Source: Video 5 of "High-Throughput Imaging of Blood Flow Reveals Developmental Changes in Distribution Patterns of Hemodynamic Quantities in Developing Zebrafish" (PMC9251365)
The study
The authors mount up to 50 living, anaesthetised zebrafish in agarose, film their red blood cells at high speed on a fluorescence stereomicroscope with a robotic stage, and track the cells to estimate flow speed, vessel diameter, hematocrit and wall shear stress in trunk vessels between 2 and 6 days post-fertilization (dpf).

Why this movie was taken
It is the representative recording for the 6 dpf group (zebrafish #29, untreated). Red blood cells carry dsRed (gata1:dsRed); vessel walls are not shown. The red-yellow-white colours probably show signal intensity, but the paper does not say. Single panel, whole fish on its side, head left, tail right, dorsal up. Vessels at different depths overlap in the flat image. Recorded at 100 fps for 1000 frames (about 10 s) and played at real speed; this file holds about 300 frames, so some were probably dropped. Original resolution 1.85 µm; no scale bar or clock.

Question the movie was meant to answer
How do red blood cells move through the vessels at this age: where, in which directions, how fast and how steadily?

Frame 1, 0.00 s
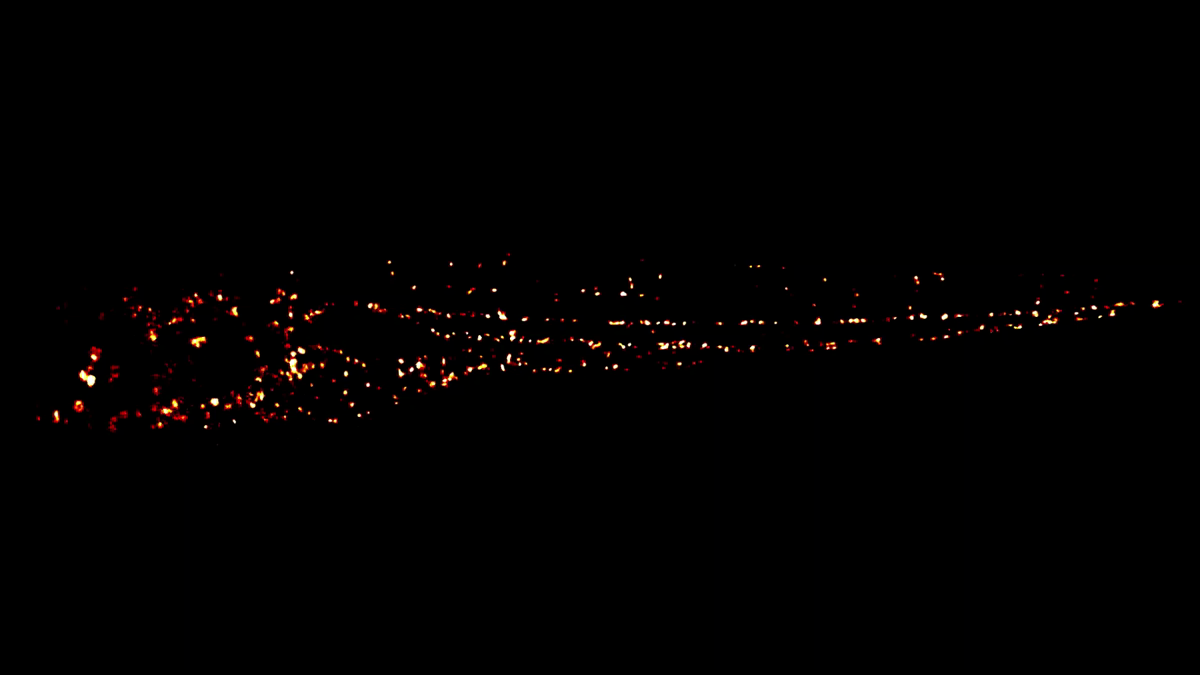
This is the closed circulation of a 6 dpf zebrafish larva, traced by its red blood cells, which carry dsRed driven by the gata1 promoter. Known anatomy supplies the walls we cannot see: a two-chambered heart beneath the head drives blood through the gill arches into the head and along the dorsal aorta. Intersegmental vessels link the aorta and the axial vein to a dorsal longitudinal vessel, and the cardinal veins return blood to the heart. Arterial flow normally surges with each heartbeat, while venous flow is smoother.

The recording will test where cells travel, which way, how fast and how steadily. Those measurements feed estimates of hematocrit and wall shear stress, the drag that endothelial cells sense.

Red cells already fill the network from head to tail tip. The upper long file in the trunk is probably the dorsal aorta and the one below it the axial vein; they converge near the tail tip, where artery normally turns into vein. A shorter ventral file probably supplies or drains the gut. Scattered dorsal cells fit the intersegmental and dorsal longitudinal vessels. Gaps between cells suggest files dilute enough to track, whereas the head's clusters probably include overlapping cells at different depths. One frame cannot show flow.

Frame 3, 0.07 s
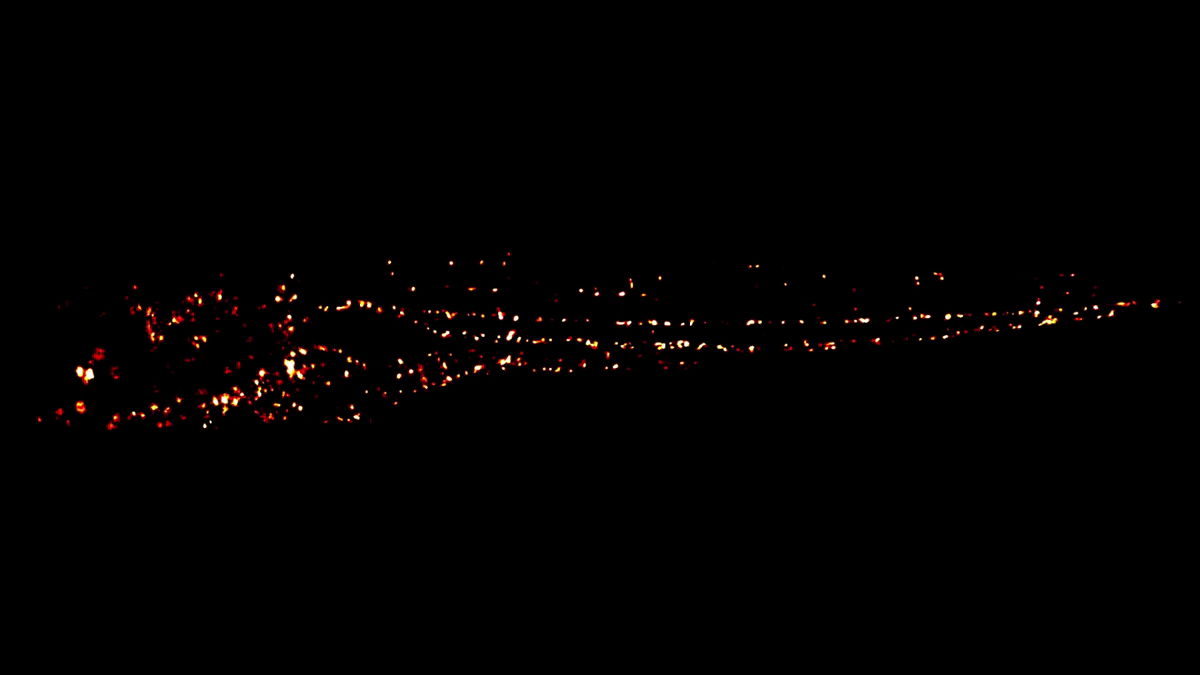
The heart's output is reaching the trunk: red cells in the upper long file step tailward, while those in the file below move headward at less than half that speed. These opposite directions support naming them dorsal aorta and axial vein. The aortic steps already shrink slightly from 0.00 to 0.07 s, so the trunk has probably just passed the peak of a pulse. Just behind the head, aorta and vein lie over each other along a shared arch and cells pass in both directions there, so crowding in the arch cannot be read as arterial filling alone.

Beneath the head, loose cells gather into a brighter cluster by 0.07 s, joined by others arriving from behind. With aortic flow fading, this fits a heart chamber refilling with venous blood, but the wall is invisible and less than one beat has passed, so pulsatility is untested.

Most dorsal cells and those at the tail tip move much less than the anterior aortic cells. Narrow, resistive intersegmental vessels probably slow them, though lodged cells are another possibility. In the head, cells change places too fast to match individually.

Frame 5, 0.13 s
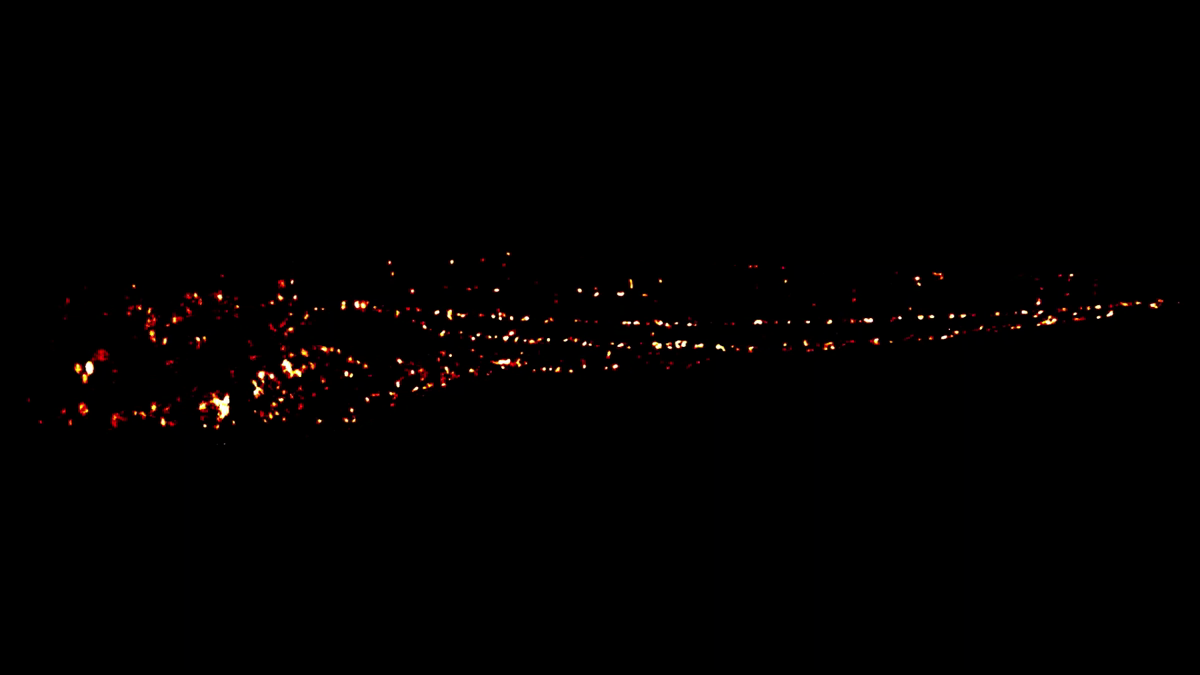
The heart is refilling, so the push on the arterial blood is fading. In the dorsal aorta, red cells still step tailward, but mid-trunk cells move about a fifth more slowly from 0.10 to 0.13 s than from 0.07 to 0.10 s, after allowing for slightly uneven frame timing. Cells beneath the head, loosely spread at 0.07 s, merge by 0.10 s into a compact bright mass that broadens by 0.13 s. Its position and timing fit blood pooling in a relaxing heart chamber, probably the atrium because cells reach it from behind, although overlapping cells could exaggerate its brightness.

The axial vein keeps its headward pace while the aorta slows, so venous return looks much steadier than arterial flow within this part of the beat. Its cells travel at a little over half the mid-trunk aortic speed. Dorsal-vessel and tail-tip cells advance far less. The aortic slowing is the first hint of pulsatility, but only a repeated cycle can confirm it.

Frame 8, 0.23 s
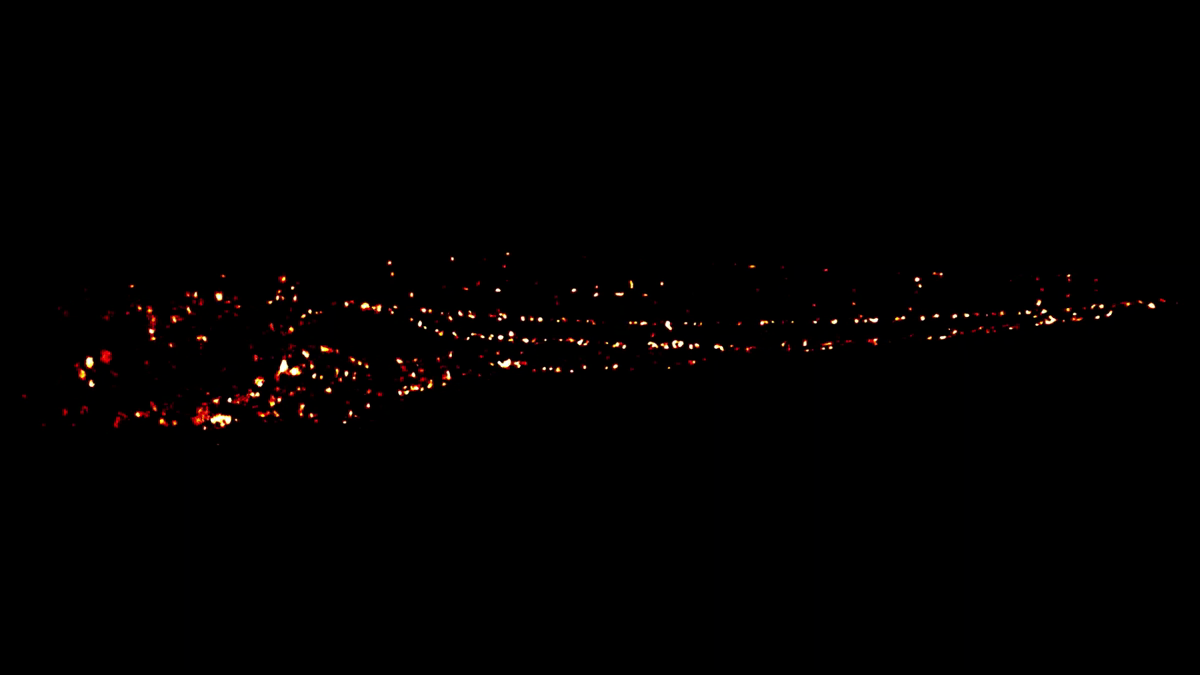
Blood now passes between the heart's chambers, the last step of filling. The compact mass beneath the head shifts ventrally between 0.13 and 0.17 s and then stays put, a jump that fits atrial contraction loading the ventricle. A fainter region just in front brightens in the same step and fades through 0.23 s. Because it fills with the ventricular mass and not after an ejection, it is probably a deeper or more anterior part of the ventricle. These chamber names rest on known anatomy.

From 0.20 s, red cells leave the cluster behind the heart and by 0.23 s form a loose stream toward it. This fits venous return through a common cardinal vein refilling the atrium as it relaxes.

The trunk meanwhile receives less push. By 0.23 s anterior aortic cells have slowed to about a third of their speed at the start, and mid-trunk cells to about half, but neither stops. Elastic recoil of the arteries probably keeps blood moving between beats. Axial vein cells continue headward at an almost unchanged pace. Dorsal-vessel cells change little over this short interval.

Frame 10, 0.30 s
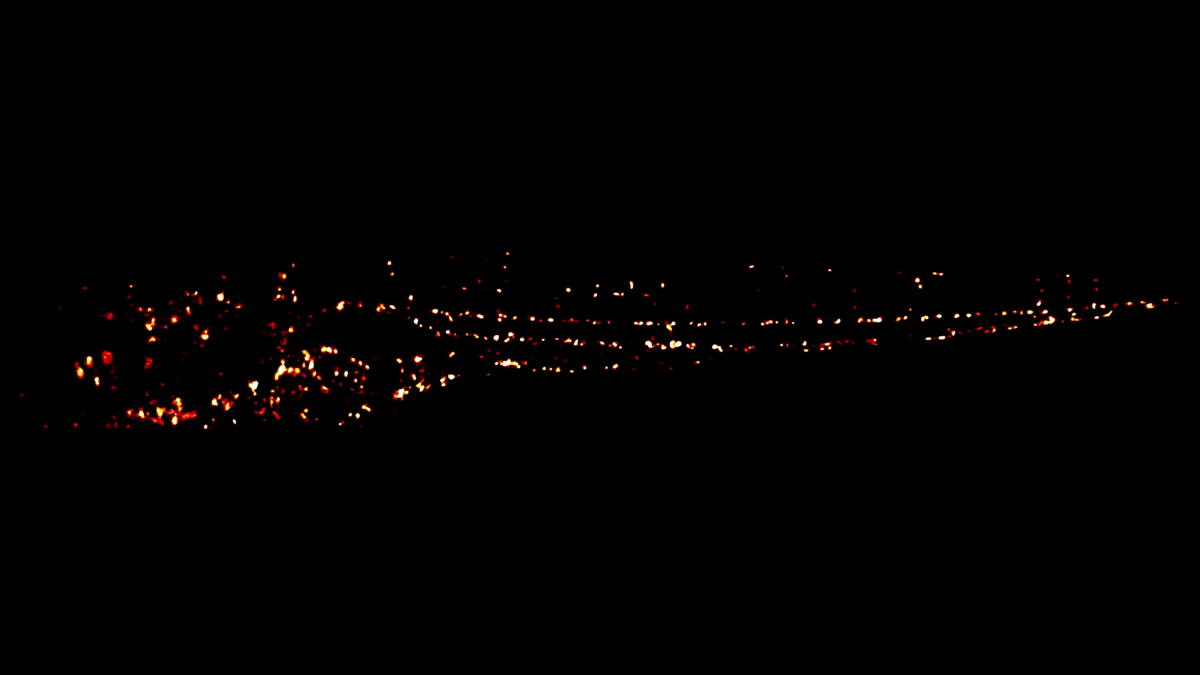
The ventricle now contracts, starting the next beat, and the trunk answers almost at once. The compact mass of red cells beneath the head, intact at 0.23 s, has broken up by 0.27 s. By 0.30 s its place is nearly empty, while cells and a smeared streak lie farther forward, as expected if blood is driven into the outflow tract and gill arches. This supports reading that mass as a filled ventricle, though the wall remains unseen.

Behind it, incoming cells gather into a bright clump at 0.27 s that loosens and advances by 0.30 s. This fits the atrium refilling with venous blood while the ventricle empties.

In the dorsal aorta, cells that were at their slowest up to 0.27 s speed up by more than half from 0.27 to 0.30 s, along both the anterior and the middle trunk. The pulse therefore crosses the gill arches within a few hundredths of a second of ejection. A slowing followed by a renewed surge is direct evidence of pulsatile aortic flow. Axial vein cells keep nearly the same headward pace, so little of this pulse reaches the venous side.

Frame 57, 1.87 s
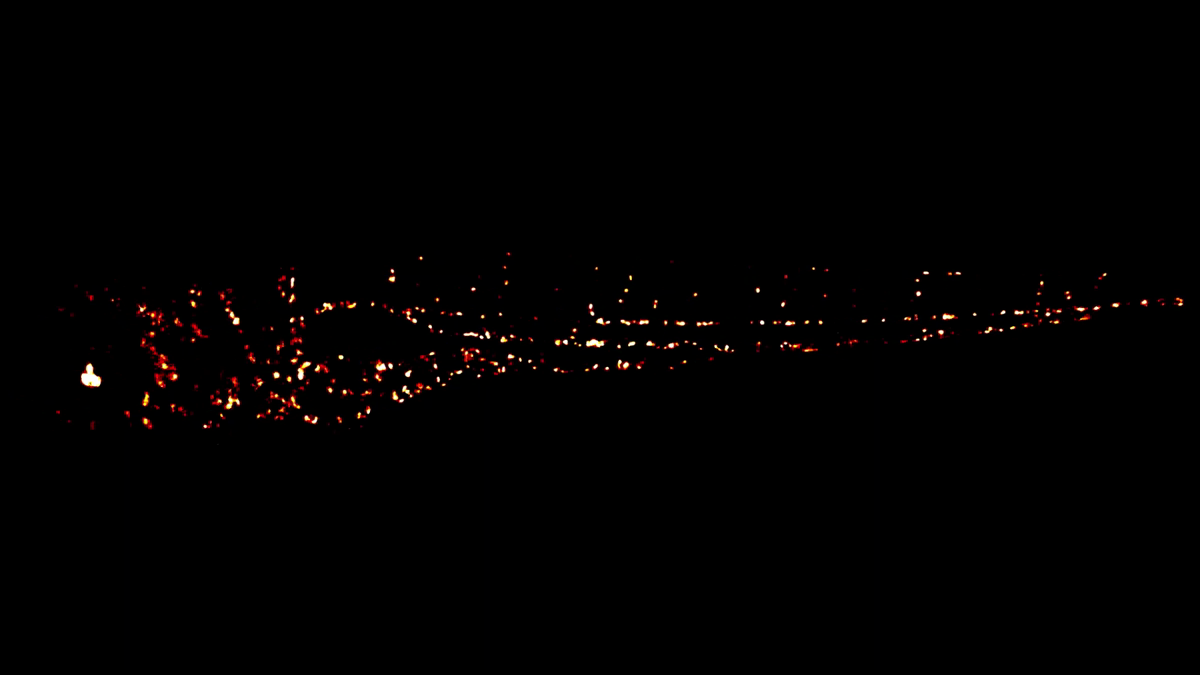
Roughly five heartbeats later, the heart is still cycling at about 0.3 s, or roughly 200 beats per minute. Aortic cells slow from 1.57 s to a minimum near 1.75 s, then surge to 1.87 s, when they move about three times faster. This repeats the first beat and confirms pulsatile arterial flow, while axial vein cells keep moving headward with little change.

Red cells are unevenly spaced along the aorta. A stretch nearly free of them, presumably mainly plasma, is passing through the anterior trunk, and new cells already follow behind it from the head end by 1.87 s. Cells on the slanting path below the aorta are not leaving it for the gut: they climb headward, so this path is the axial vein rising to run beside the aorta. The gap therefore reflects uneven arrival of cells from upstream.

Dorsal cells have regrouped since 0.30 s, arguing against widespread lodging.

Over the eye, a few large bright spots gather from 1.57 to 1.87 s around one centre with short radiating branches. Known larvae carry a basket of hyaloid vessels around the lens at 5 dpf (PMC2169232), so these are probably single red cells entering that network, perhaps magnified by the lens, and not a pool.

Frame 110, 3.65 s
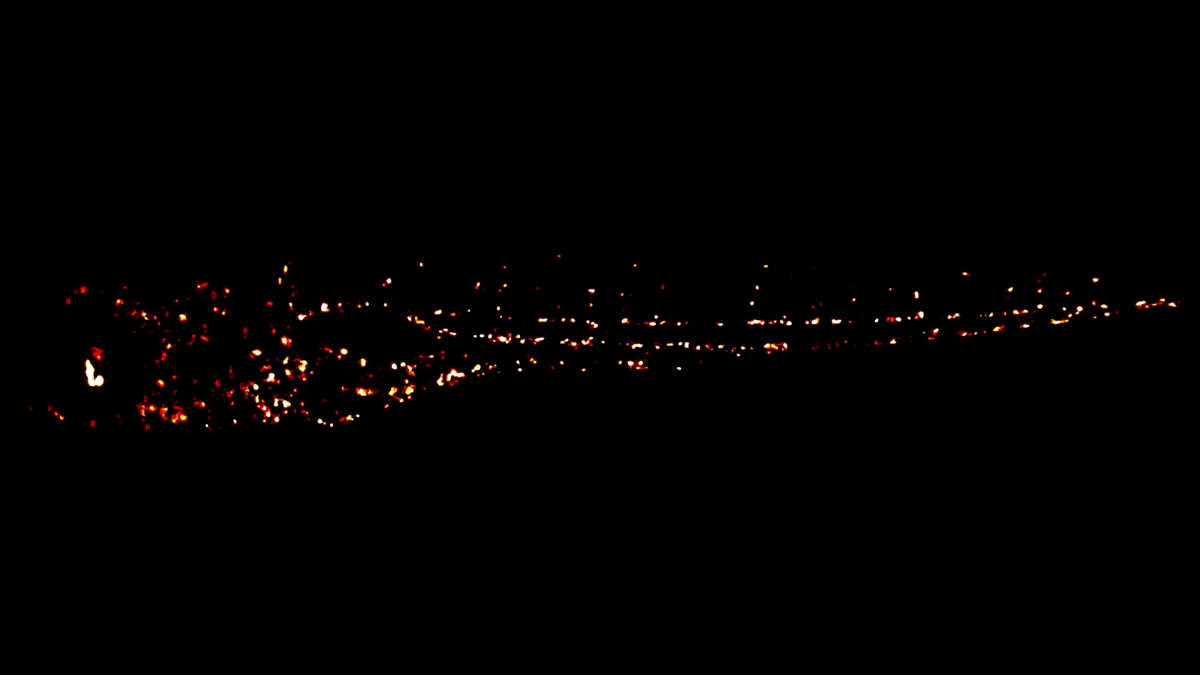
About six heartbeats on, the heart still pumps at roughly 0.3 s per beat. Red cells stream in from behind and build the rear mass from 3.41 to 3.48 s. By 3.55 s the mass has jumped ventrally and forward, then it breaks up between 3.58 and 3.65 s. This sequence fits atrial filling, atrial contraction into the ventricle, then ejection, and strengthens the earlier chamber assignments. Anterior aortic cells are slowest just before 3.61 s and about twice as fast by 3.65 s, so the surge again follows ejection.

Over the eye, only a few small cells were left by 3.34 s, and new ones enter at the common centre and spread along a branch through 3.65 s. Bright and empty spells there thus follow how many cells happen to enter the hyaloid vessels.

Red cells again occupy part of the anterior trunk aorta, so the plasma gap seen at 1.87 s has moved on. Axial vein cells keep drifting headward, by several cell lengths per beat, while most dorsal cells shift less. Dorsal cells have nevertheless regrouped since 1.87 s, consistent with slow, unblocked flow.

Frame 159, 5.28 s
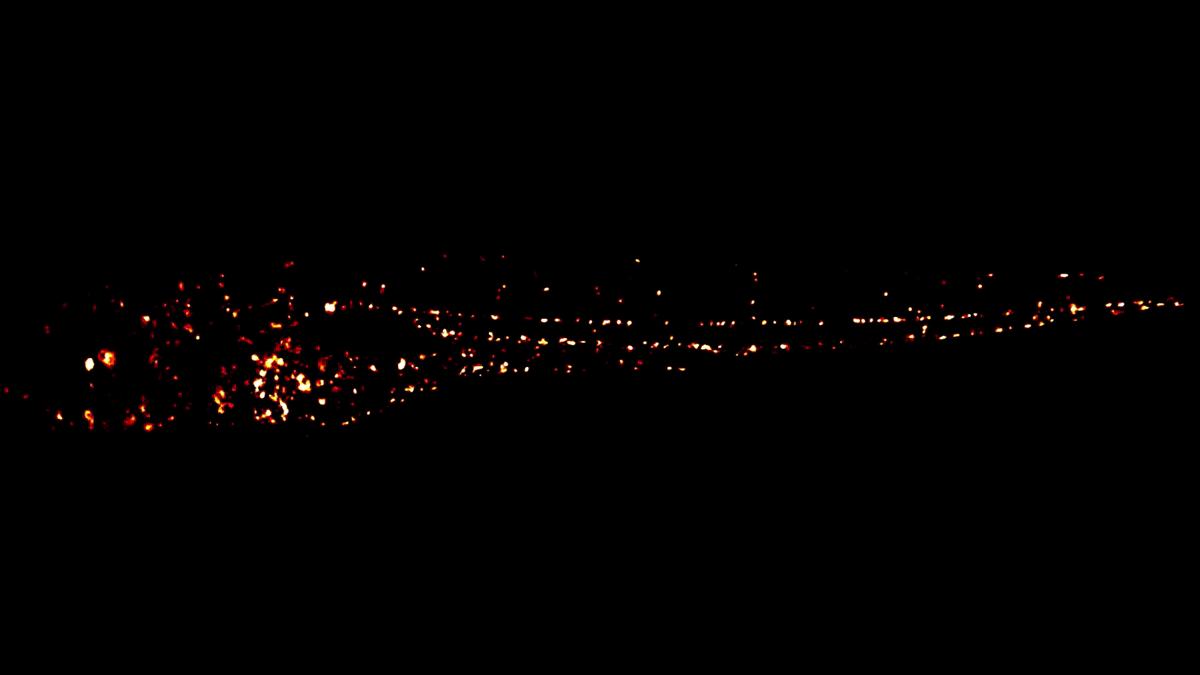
The heart keeps the same rhythm and sequence as at 3.65 s. Red cells packed in the rear chamber at 4.98 s reach the ventral, forward chamber by 5.05 s. That chamber has emptied by 5.15 s, and a new rear mass builds from 5.18 s, about 0.3 s after the last. The anterior aorta surges from 5.15 to 5.22 s, straight after ejection.

Behind the atrium, cells from two directions meet in an oblique file at 5.05 to 5.08 s, before the refill. One stream descends from the head and the other comes from the trunk, which fits anterior and posterior cardinal veins joining a common cardinal vein, where blood queues until the atrium relaxes.

Ventral to that file, a mesh of cells barely shifts during the beat. Slow, branching liver sinusoids could explain it, although gut vessels may overlap there.

In the posterior trunk, aortic cells advance at only about a fifth of the anterior speed and almost without surges, so the pulse is strongly damped along the aorta. Each intersegmental artery probably takes a share of the flow on the way. Trains of aortic cells with plasma gaps between them have moved on since 3.65 s. Over the eye, the hyaloid cells have also changed places.

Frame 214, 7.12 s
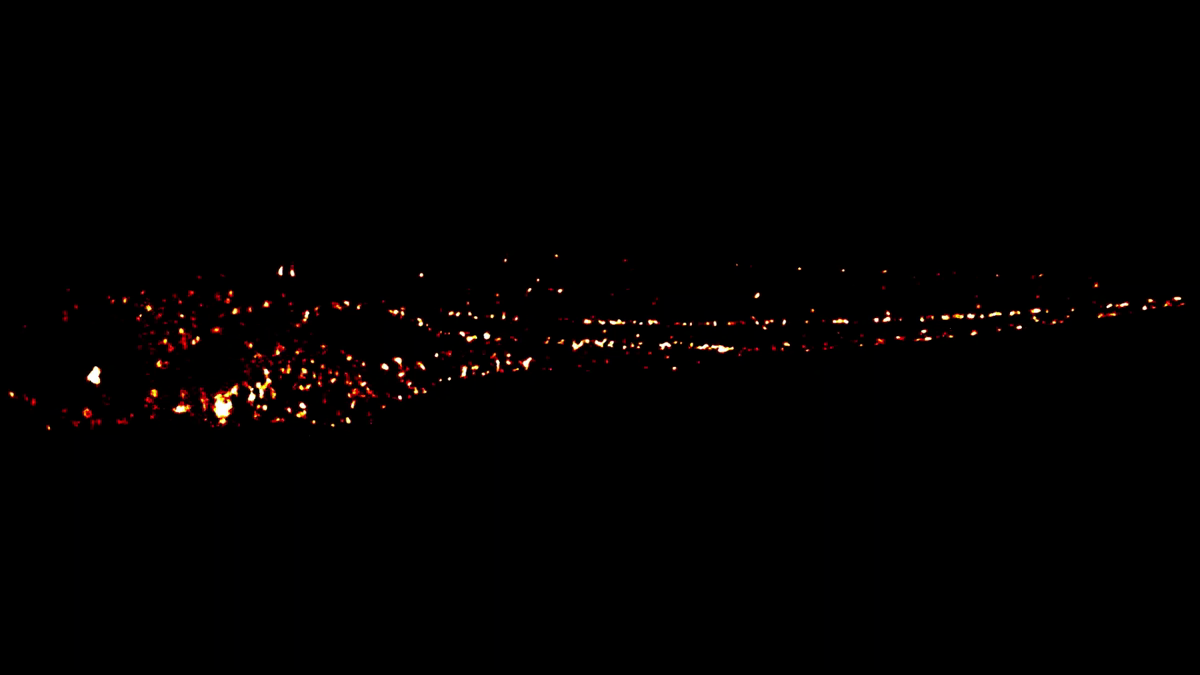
The heart still beats about every 0.3 s, but each beat can carry a different red-cell load. At 6.82 and 7.12 s the presumed atrium holds a large, compact mass of cells, whereas at 5.28 s, probably a similar phase, it held only a small cluster. Uneven venous delivery would explain this.

Between 6.82 and 6.86 s the mass moves ventrally and forward into the presumed ventricle, and it breaks up around 6.96 s. Aortic cells, slowest just before that, reach about three times that speed by 7.02 s. Incoming venous cells then bridge to the refilling atrium until the stream separates by 7.12 s, perhaps as atrial contraction begins.

Over the eye, one small cell remains at 6.92 s and others join it near the centre of the hyaloid network from 6.96 to 7.02 s, merging into a large spot. Their coming just after ejection may be chance, since earlier arrivals there did not keep time with the heart.

In mid-trunk, the axial vein carries a denser train than at 5.28 s and moves steadily headward, while aortic cells travel tailward in surges. The posterior gut file has thinned, so local hematocrit fluctuates even though the rhythm is steady.

